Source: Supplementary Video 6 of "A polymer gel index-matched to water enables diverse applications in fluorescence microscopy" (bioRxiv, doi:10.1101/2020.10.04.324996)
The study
The authors test BIO-133, a UV-curable polymer, as a mounting material for fluorescence microscopy of cultured cells, Drosophila tissue and C. elegans.

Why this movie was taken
It is the Drosophila tissue example. Early-pupal wings (neur-GAL4, UAS-CD4-tdTomato; pupae equivalent to about 7.5-8 h at 25°C) were dissected out and held in culture medium between thin BIO-133 layers. CD4-tdTomato marks neuronal membranes. In the matching figure, the upper axon belongs to the TSM1 pioneer sensory neuron and the lower one to the neighbouring L3 neuron. There is one panel, a single-view light-sheet (diSPIM) recording; the matching figure panel is a deconvolved maximum intensity projection. The 'red-hot' colours show intensity of one label, from black through red to yellow-white; volumes were bleach corrected, so overall brightness over time should be read with caution. 360 volumes, 5 s apart, clock 0 min 0 s to 29 min 55 s. Scale bar 10 µm.

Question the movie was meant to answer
What, if anything, changes in the shape of the two axons and in the distribution of their membrane label over half an hour, where, and on what time scale?

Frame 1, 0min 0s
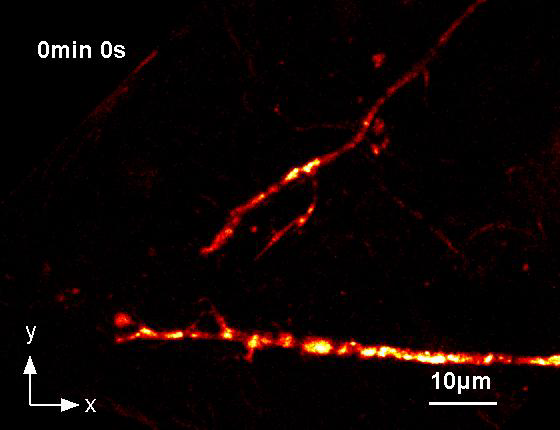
The system is a pair of young sensory neurons wiring the fly wing. In the early pupa, the TSM1 pioneer neuron (upper axon) and its neighbour L3 (lower axon) send axons through the wing toward the central nervous system. In earlier work, TSM1 normally grows to meet and bundle with the L3 axon. Such axons advance by extending and retracting actin-based filopodia and branches, keeping those in favourable positions, while microtubule motors move membrane along the shaft. CD4-tdTomato, a transmembrane protein, reports both the surface outline and membrane packed into vesicles or folds. Sampling every 5 s can catch protrusion and transport; half an hour tests whether the axons advance or meet, and whether the explant stays active.

At the start the two axons are separate. TSM1 ends in a tapering tip roughly 12 µm short of L3, and carries a long side branch leaving just beside a membrane-rich stretch of shaft, so its leading region is probably still exploring. L3 is studded with label-rich swellings, possibly cargo clusters or varicosities, and bears short side processes, one angled toward TSM1; its visible end is forked beside a rounded, labelled body. One frame cannot show which structures are growing, retracting or moving.

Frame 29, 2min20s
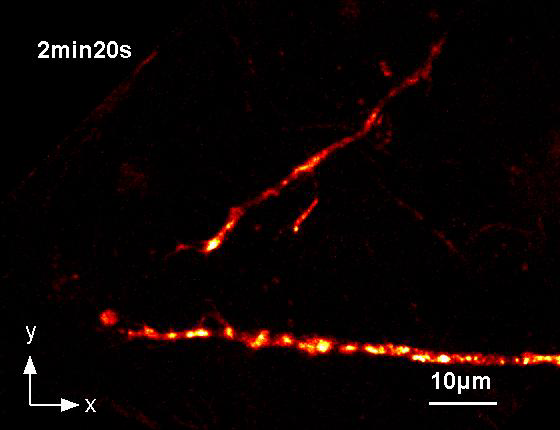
TSM1 is remodelling its leading region, withdrawing one process while sending out another. Its side branch shortens progressively by about 7 µm, leaving a short, label-rich stub on a very faint neck. From about 1min35s, the main tip extends a thin process roughly 5 µm long, running more alongside L3 than straight at it. This speed and thinness suggest an actin-driven filopodium, while the withdrawn branch has probably lost its actin support or adhesion.

CD4-tdTomato also redistributes within TSM1: the mid-shaft concentration weakens as the tip becomes strongly labelled just before and during protrusion. Transport of membrane to the tip would fit, but local folding or swelling there could look similar.

L3 is active without net advance. The process on its side away from TSM1 is mostly withdrawn between 1min10s and 1min35s, fine filaments at its end come and go, and its swellings rearrange. The axons have not met.

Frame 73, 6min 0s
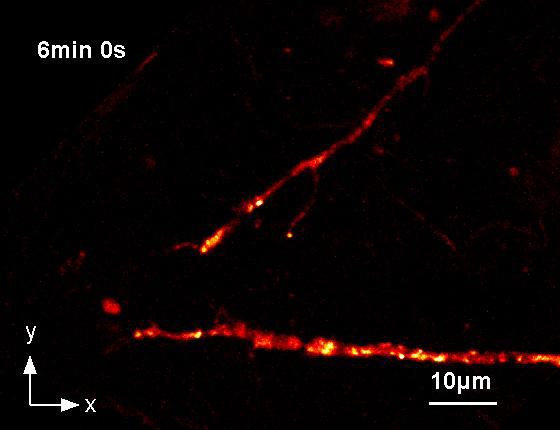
TSM1 has shifted from rapid remodelling to holding its ground. The withdrawing side branch stalls rather than disappearing: its neck regains label by about 3min35s, and its tip creeps forward by roughly 1 µm. A bright terminal spot persists as the branch shaft dims, perhaps an adhesion site or a small membrane packet. The earlier guess that this branch had lost its support is therefore weakened. The thin process at the main tip fades, returns and changes shape without lengthening clearly, and the label-rich tip itself advances by less than about 1 µm.

TSM1's membrane label keeps redistributing, but not as one traceable cargo. A concentration at the branch base shuttles back and forth over about 2-3 µm between 5min25s and 5min55s. The bright spots seen about 8 µm closer to the tip at 6min appear there within a single 5 s interval, while label is still present at the base. Local gathering or folding of membrane explains them as well as a very fast arrival would, so no transport speed can be read from them.

L3 tests both sides. Its looped process facing TSM1 opens and shrinks, while its neighbouring swellings blend into a broader stretch. On the opposite side, the process withdrawn earlier regrows from about 3min, and a spot sits about 6 µm from the shaft from about 4min50s to 5min35s before fading, which suggests a thin filament carrying membrane briefly outward. The axons remain apart.

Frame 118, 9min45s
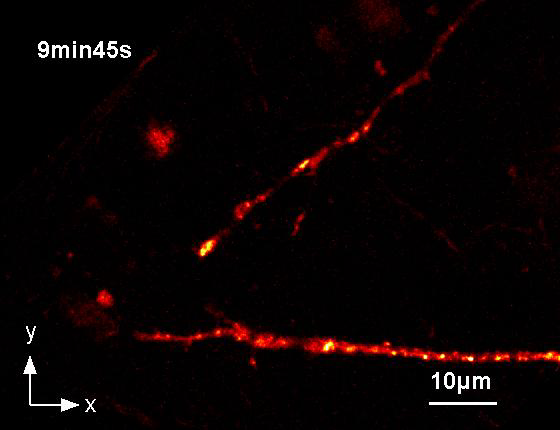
TSM1 gives up its leading protrusion without advancing. The thin process at the main tip shortens gradually from about 6min40s and is essentially gone by about 9min10s, leaving a compact, membrane-rich tip within about 1 µm of its earlier position. It probably tested the surroundings and was withdrawn as its actin disassembled, with the tip acting as a membrane reserve. The side branch persists, though its neck fades again and its bright terminal spot is lost, so that spot was not a lasting anchor.

In TSM1's distal shaft, label moves both ways. One bright spot runs about 3 µm toward the cell body between 7min40s and 7min55s (roughly 0.2 µm/s if it is one packet), then returns the same distance toward the tip by 8min30s at about half that speed, ending beside a stationary swelling. Such a reversal would fit a cargo held by opposing motors, or a membrane fold sliding along the shaft, but it delivers nothing to the tip.

L3 becomes more evenly beaded toward its end, while its process facing TSM1 changes from a loose loop to an angled spike about 5 µm long. On the opposite side, the thin process comes back as a knobbed thread from about 7min, and a second, shorter one appears nearer L3's end from about 7min15s. The axons still do not touch.

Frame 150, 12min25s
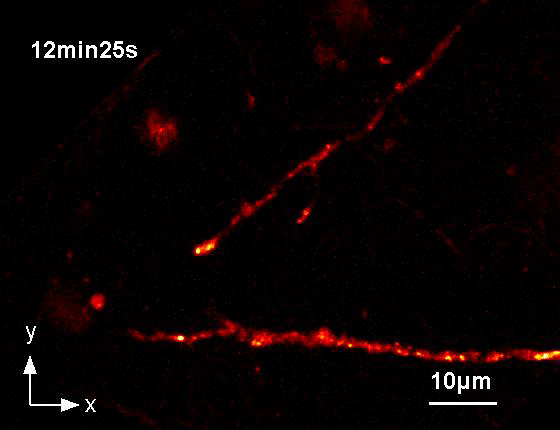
TSM1 remains paused: its compact, membrane-rich tip sends out no new visible process and shifts by less than about 1 µm, leaving the gap to L3 open. Label within the tip repeatedly splits and merges, so the membrane is still rearranging without producing growth. The side branch holds its length until about 11min20s, then loses roughly 1.5-2 µm of label from its free end. A spot reappears at the former end between 11min50s and 12min5s, so membrane can still reach it, and a faint neck is visible again by 12min25s.

Across the branch base, membrane traffic runs in both directions. A bright spot moves about 5 µm toward the tip between 10min45s and 11min10s (roughly 0.2 µm/s). Another moves nearly 4 µm toward the cell body between 11min20s and 11min55s (about 0.1 µm/s), then turns back by almost 2 µm within 15 s. Motor-driven transport with reversals would explain this, although sliding folds remain possible.

L3's process facing away from TSM1 is probably longer than its visible knob: a second spot lies about 6-7 µm from the shaft from 10min45s, and one appears briefly near 10 µm at 11min25s, before only the knob remains. The spike facing TSM1 weakens for a time. Near L3's end, two beads move about 2-3 µm toward the cell body between 11min40s and 12min25s, against the direction of growth, while the end itself extends by only about 1 µm.

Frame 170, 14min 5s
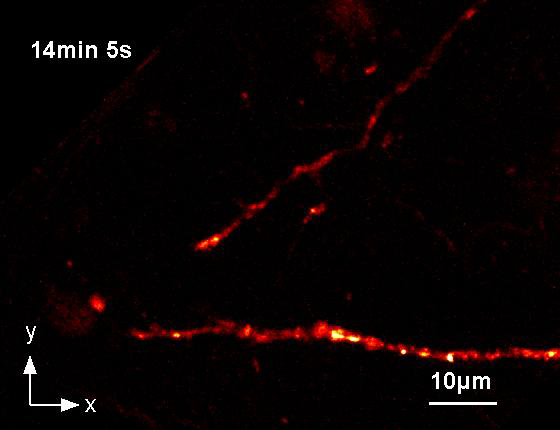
L3 carries a pulse of membrane toward its end by fast transport. A streak of bright CD4-tdTomato enters the proximal shaft at about 13min40s and moves tipward in every successive frame, covering nearly 30 µm by 14min5s, when it reaches the mid-shaft. That is about 1 µm/s, far too fast for bulk flow or growth and in the range of kinesin-driven cargo; in adult fly wing axons, mitochondria reach up to 1 µm/s [PMC4732301]. L3's end stays put meanwhile. L3 also loses most of its weakened spike facing TSM1, leaving a low ridge.

TSM1 bends its shaft without advancing. Just on the cell-body side of the branch base, a nearly straight stretch becomes a distinct kink from about 13min, displaced sideways by roughly 1.5-2 µm, while the tip and more proximal shaft hold position. Such local bending probably reflects altered tension or attachment, or movement of the tissue beneath.

Membrane packed into TSM1's tip spreads back along several micrometres of distal shaft, so the proposed tip reserve is not fixed. The side branch's neck fades below detection and its label-rich end swings. From that end a very faint filament grows toward L3, from about 2 µm at 13min35s to 4-5 µm by 13min55s, a pace and thinness that suggest a filopodium.

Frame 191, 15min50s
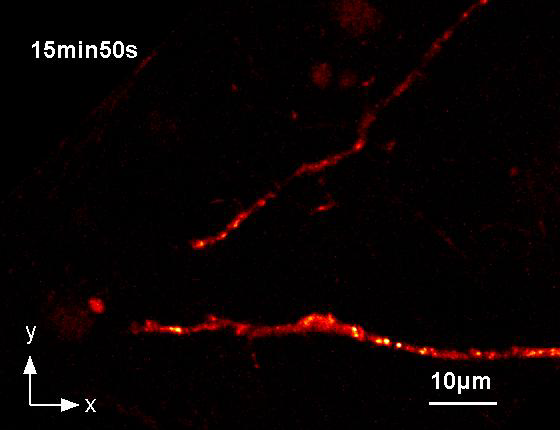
L3 completes a long-range delivery of membrane. The fast streak passes the mid-shaft at 14min5s and covers another 20 µm or so toward L3's end by 14min30s, at nearly 0.9 µm/s, so in under a minute it has travelled almost 50 µm. It then parks as a bright stretch short of L3's end until about 15min30s and disperses without the end advancing, so delivery alone does not make this axon grow. A slower spot moves about 11 µm tipward between 14min5s and 14min40s, roughly 0.3 µm/s, then stops beside the mid-shaft swelling. Two speeds in one axon fit different cargoes or motors, or one motor interrupted by pauses.

L3's shaft at that swelling also begins to bend toward TSM1. Both its near and far edges shift by about 1.5-2 µm with little change in thickness, so the low dome is a curve in the axon rather than a local store of membrane. Its process facing away regains a faint thread joining its isolated spot, so it had thinned rather than been lost.

TSM1's faint filament toward L3 persists through 14min45s, then breaks up by 15min30s without reaching L3. The side branch's neck briefly regains label while its end swings and thins, and the shaft just tipward of the branch dims from about 15min15s. TSM1's tip remains nearly stationary and its kink persists, so that bend is not a passing fluctuation.

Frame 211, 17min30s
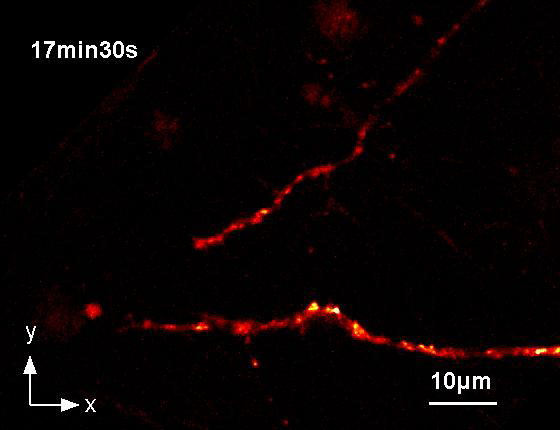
L3 bends further toward TSM1, a change in axon shape rather than forward growth. The low dome becomes an arch: its underside hollows and its crest moves another 1.5-2 µm toward TSM1 by 17min30s. Local tension, slack or a shift of the tissue beneath could each produce this. Two intense membrane spots sit on the crest. One of them climbed there from the cell-body side, moving about 3 µm between 16min10s and 16min40s (roughly 0.1 µm/s), so it is probably a travelling vesicle cluster or fold that lodges at the bend. A small nub appears under the arch from about 16min50s.

Tipward of the arch, bright spots come and go in both directions without one traceable path, while a swelling forms where L3's process facing away leaves the shaft. That process's isolated spot brightens, and from 17min10s a fainter spot lies as far as 10 µm from the shaft, possibly marking a longer filament too thin to see.

TSM1's side branch breaks into faint, splayed fragments by 16min40s and nearly disappears, while a short stub remains at its base. In the distal shaft a bright patch drifts about 4-5 µm away from the tip between 15min55s and 17min25s, only about 0.05 µm/s, while the thinned stretch near the branch refills. The tip does not advance.

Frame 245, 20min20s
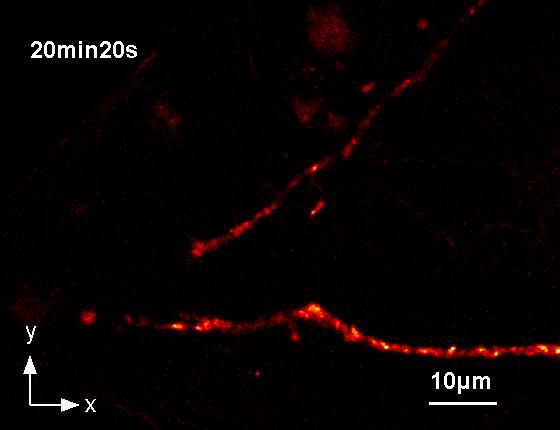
TSM1 refills its side branch. A label-rich spot at the branch base at 18min0s is followed by one about 3 µm farther out at 18min25s (roughly 0.1 µm/s if it is one packet). From 18min55s the branch end is a bright rod 2-3 µm long that persists on a barely visible neck, so the earlier near-disappearance was thinning or loss of label, not final withdrawal. TSM1's sharp kink largely straightens by 20min20s, so the bend is reversible, probably through changing tension or tissue shifts. Its tip pushes out by about 1 µm and draws back again.

L3 keeps its arch, and its crest proves to be a stopping point for moving cargo. The two crest spots draw together by about 19min25s; at 19min50s one separates and travels about 5 µm down the arch toward the cell body by 20min20s, roughly 0.2 µm/s. Near L3's end, a bright streak runs about 7 µm tipward between 17min40s and 18min0s and label then returns as far by 18min20s, before gathering there again from about 19min20s, again without growth.

Beneath the arch, the nub lengthens to about 3 µm and remains as a knobbed process. The neighbouring process facing away loses its thread and basal swelling, and its end spot dims while drifting about 2 µm outward; the fainter spots beyond it come and go, so a longer filament remains uncertain.

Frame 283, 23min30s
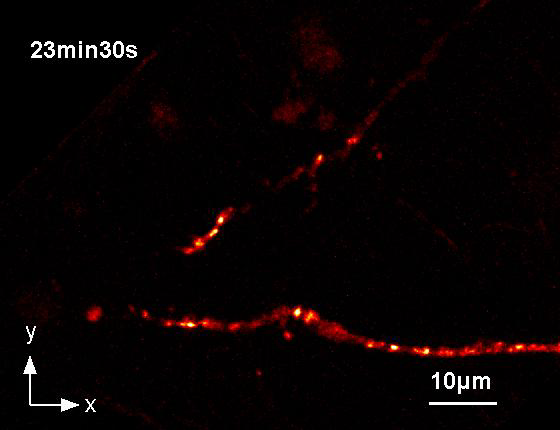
TSM1 abruptly concentrates its membrane at the leading end. Between 23min0s and 23min30s, CD4-tdTomato intensifies in the last 8-10 µm while about 6 µm of shaft behind it, already thinning since about 22min25s, fades almost below detection. Membrane drawn forward could explain this, as could tension or pearling that thins one stretch and swells another. The shaft is probably not severed, given how the branch neck recovered, but one frame cannot exclude it. The tip tapers and gains at most 2 µm, still short of L3.

Before this, a bright spot near TSM1's branch runs about 6 µm tipward between 20min20s and 20min50s (0.2 µm/s if one packet). From 22min25s to 23min30s, bright label at the branch base only shuttles back and forth over about 3-4 µm, so traffic there goes both ways with little net movement. The branch's bright rod shrinks and disperses, leaving a faint beaded thread, so its refilling was temporary.

L3's arch persists, its crest shifting about 2 µm tipward as the label there resolves again into two spots. The knobbed process beneath loses most of its neck label after 22min25s. From about 20min50s L3's distal end breaks into two beads separated from the shaft by faint gaps of 2-3 µm, so its very end is thinning without yet changing position.

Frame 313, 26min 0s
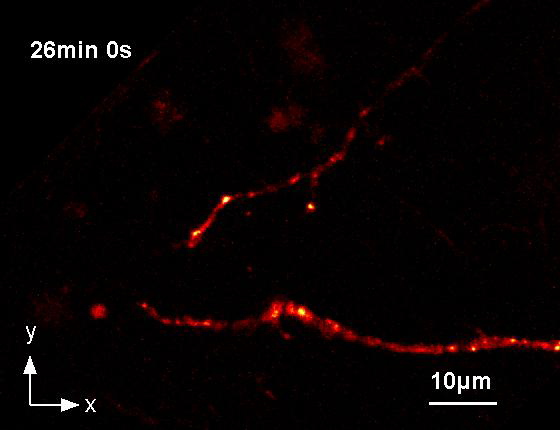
TSM1 reconnects its distal segment visibly to the rest of the axon, so the shaft was thinned, not severed. Label spreads about 5 µm from the leading segment back toward the cell body by 24min20s (roughly 0.1 µm/s), and the remaining gap closes by 25min35s. Membrane that had gathered distally probably flowed back as tension eased, although supply from the cell body side could also contribute. As it refills, this stretch develops an elbow that moves about 2 µm sideways. Local slack or a point of attachment would fit. As the gap closes, a thin process about 3 µm long springs from the tip at 25min25s, pointing alongside L3, then fades by 26min, so protrusion has resumed but is not yet stable.

TSM1's side branch refills a second time from about 24min45s, ending as a bright terminal spot 4-5 µm from the shaft by 26min, so its label cycles over minutes.

L3 sends membrane back toward its cell body: in the proximal shaft a bright spot travels about 16 µm between 24min10s and 24min55s, roughly 0.35 µm/s, consistent with retrograde motor transport. L3's arch steepens on its tipward side as label spreads there, and the process beneath stays attached as its knob dims. L3's beaded end now draws back by about 1.5 µm, and the axons remain apart.

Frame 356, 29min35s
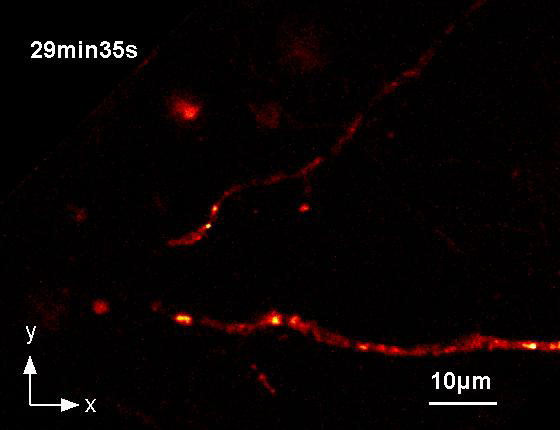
TSM1 extends its leading tip again, turning alongside L3 rather than toward it. The tip process is back by about 26min25s and reaches 2-3 µm by 26min45s. Only afterwards, as a stretch of shaft between elbow and branch thins to near invisibility by 27min30s, does CD4-tdTomato concentrate at the base of the process, most strongly around 27min5s to 27min15s. The process then fills and thickens by 28min25s and holds, while the shaft refills and the strongest label shifts back behind the tip. Protrusion therefore came before the membrane surge, which probably consolidated the process rather than starting it; changing tension could drive both. The branch keeps its length and terminal spot, so this refilling lasts longer than the first.

L3's distal end continues to draw back, by roughly 2 µm. Its beaded end rejoins the swelling behind it between 29min10s and 29min20s; the link then vanishes at 29min25s as that swelling abruptly brightens, leaving a faint spot beyond it. This suggests membrane pulled back by partial retraction or pearling, not confirmed severing. L3's arch relaxes by about 1 µm and the process beneath fades. Disconnected labelled fragments farther out form a rod, reopening the possibility of an unseen filament.

The axons remain about 11 µm apart, so half an hour shows active remodelling with only a few micrometres of net change at either end.

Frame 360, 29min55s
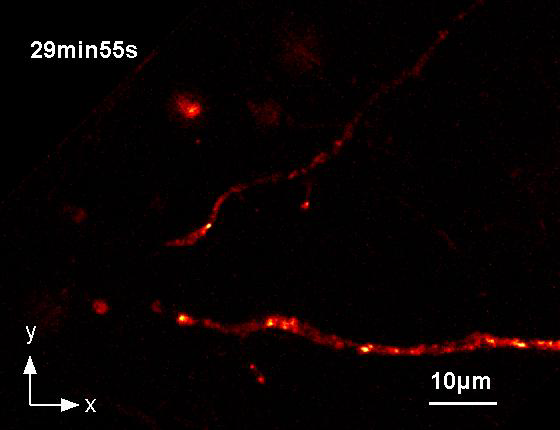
L3's thinned end recovers only in flickers. The gap in CD4-tdTomato on the cell-body side of the terminal swelling fills at 29min45s to 29min50s and dims again by 29min55s, while the swelling itself stays near the same place. A stretch that can refill within seconds has thinned rather than been severed, as seen earlier in TSM1, but the recovery is not yet stable. The fainter spot beyond the swelling remains isolated, so L3's most distal end has not visibly recovered. On the arch, the two crest spots merge into one patch by 29min55s, though their earlier merging and splitting suggests this may not last. The rod of disconnected fragments beyond L3 shortens to two spots.

TSM1 holds position: its tip does not advance, its side branch keeps its end spot, and one bright spot stays fixed at the bend, perhaps a fold or trapped vesicle. The axons end apart, with label redistributing over seconds to minutes and little net growth.

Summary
TSM1 and L3 are young sensory axons of the pupal wing. In earlier work, TSM1 grows to join L3. Here CD4-tdTomato shows both axons remodelling their membrane throughout without meeting. TSM1 withdrew its side branch by about 7 µm within 2min20s while sending out a thin tip process, which was gone by 9min10s. A quieter phase followed, then a reversible shaft kink (13min to about 20min). From 23min30s TSM1's membrane gathered at its leading end and the shaft behind thinned, then refilled by 25min35s. A new tip process flickered at 25min25s, returned by 26min45s and was consolidated by 28min25s. The branch faded and refilled repeatedly. L3 carried a streak of membrane almost 50 µm tipward at about 1 µm/s (13min40s to 14min30s), with slower spots in both directions. L3 also bent into an arch by 17min30s, lost side processes, and its end became beaded from about 20min50s and drew back from about 23min30s. Comparing first and last frames, small steps did add up: TSM1's tip ended about 5 µm farther on, running alongside L3, while L3's visible end lay roughly 5-6 µm farther back. Cytoskeletal forces and motor transport probably drive this, but neither was labelled.

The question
The movie answers this clearly for shape and label, but only partly for mechanism. Fine processes form and vanish over tens of seconds to minutes, at TSM1's tip and side branch and along distal L3 (0min to 9min45s). Shafts bend over minutes: TSM1's kink and L3's arch at 15min50s, TSM1's elbow at 29min55s. Label moves on two scales: spots and streaks travel within seconds to a minute, tipward and back, at about 0.1-1 µm/s, and whole stretches empty and refill within minutes (23min30s against 25min35s). The fastest run matches mitochondrial transport in adult fly wing axons, up to 1 µm/s [PMC4732301]. Net tip displacement is slow, a few micrometres in half an hour. Faint fibres nearby barely shift, so the bending is not drift of the whole field. Depth is lost in projection and spots can merge, so most speeds are estimates; overall brightness trends are not interpretable.

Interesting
1. L3's bend travels. Its crest lies about 6 µm nearer the tip at 29min55s than at 15min50s (roughly 0.4 µm/min), and a second low bulge appears proximally. In cultured neurons, actin waves move toward neurite tips and widen the shaft [PMC4805541], and can accompany tip retraction [PMC5741660]. L3's end did draw back, but its shaft curved without clearly thickening as the bend formed, so migrating slack fits at least as well. I am fairly sure of the movement, unsure of the cause. Test: image F-actin and microtubules together, with low-dose actin inhibitors.

2. TSM1 gathers membrane distally, thins behind, refills, and then extends. In intact wings, TSM1's actin mass stretches forward and condenses from behind, and protrusions follow [PMC10244976]; the membrane pattern could echo that, or be reversible beading from explant stress. In the second round the tip process came before the membrane gathered, so delivery did not trigger it. The sequence is clear, the link to growth weak, since it was seen only twice. Test: many axons, an actin reporter and cytosolic GFP beside CD4-tdTomato, and comparison with intact pupae.

3. TSM1's tip progresses alongside L3 rather than at it, while its branch toward L3 shortens. TSM1 normally crosses the wing and then turns toward the wing base [PMC10244976], so this may be the start of that turn, guided by L3 at a distance or by other tissue cues. This is speculative, from one pair. Test: longer recordings, and laser ablation of L3.

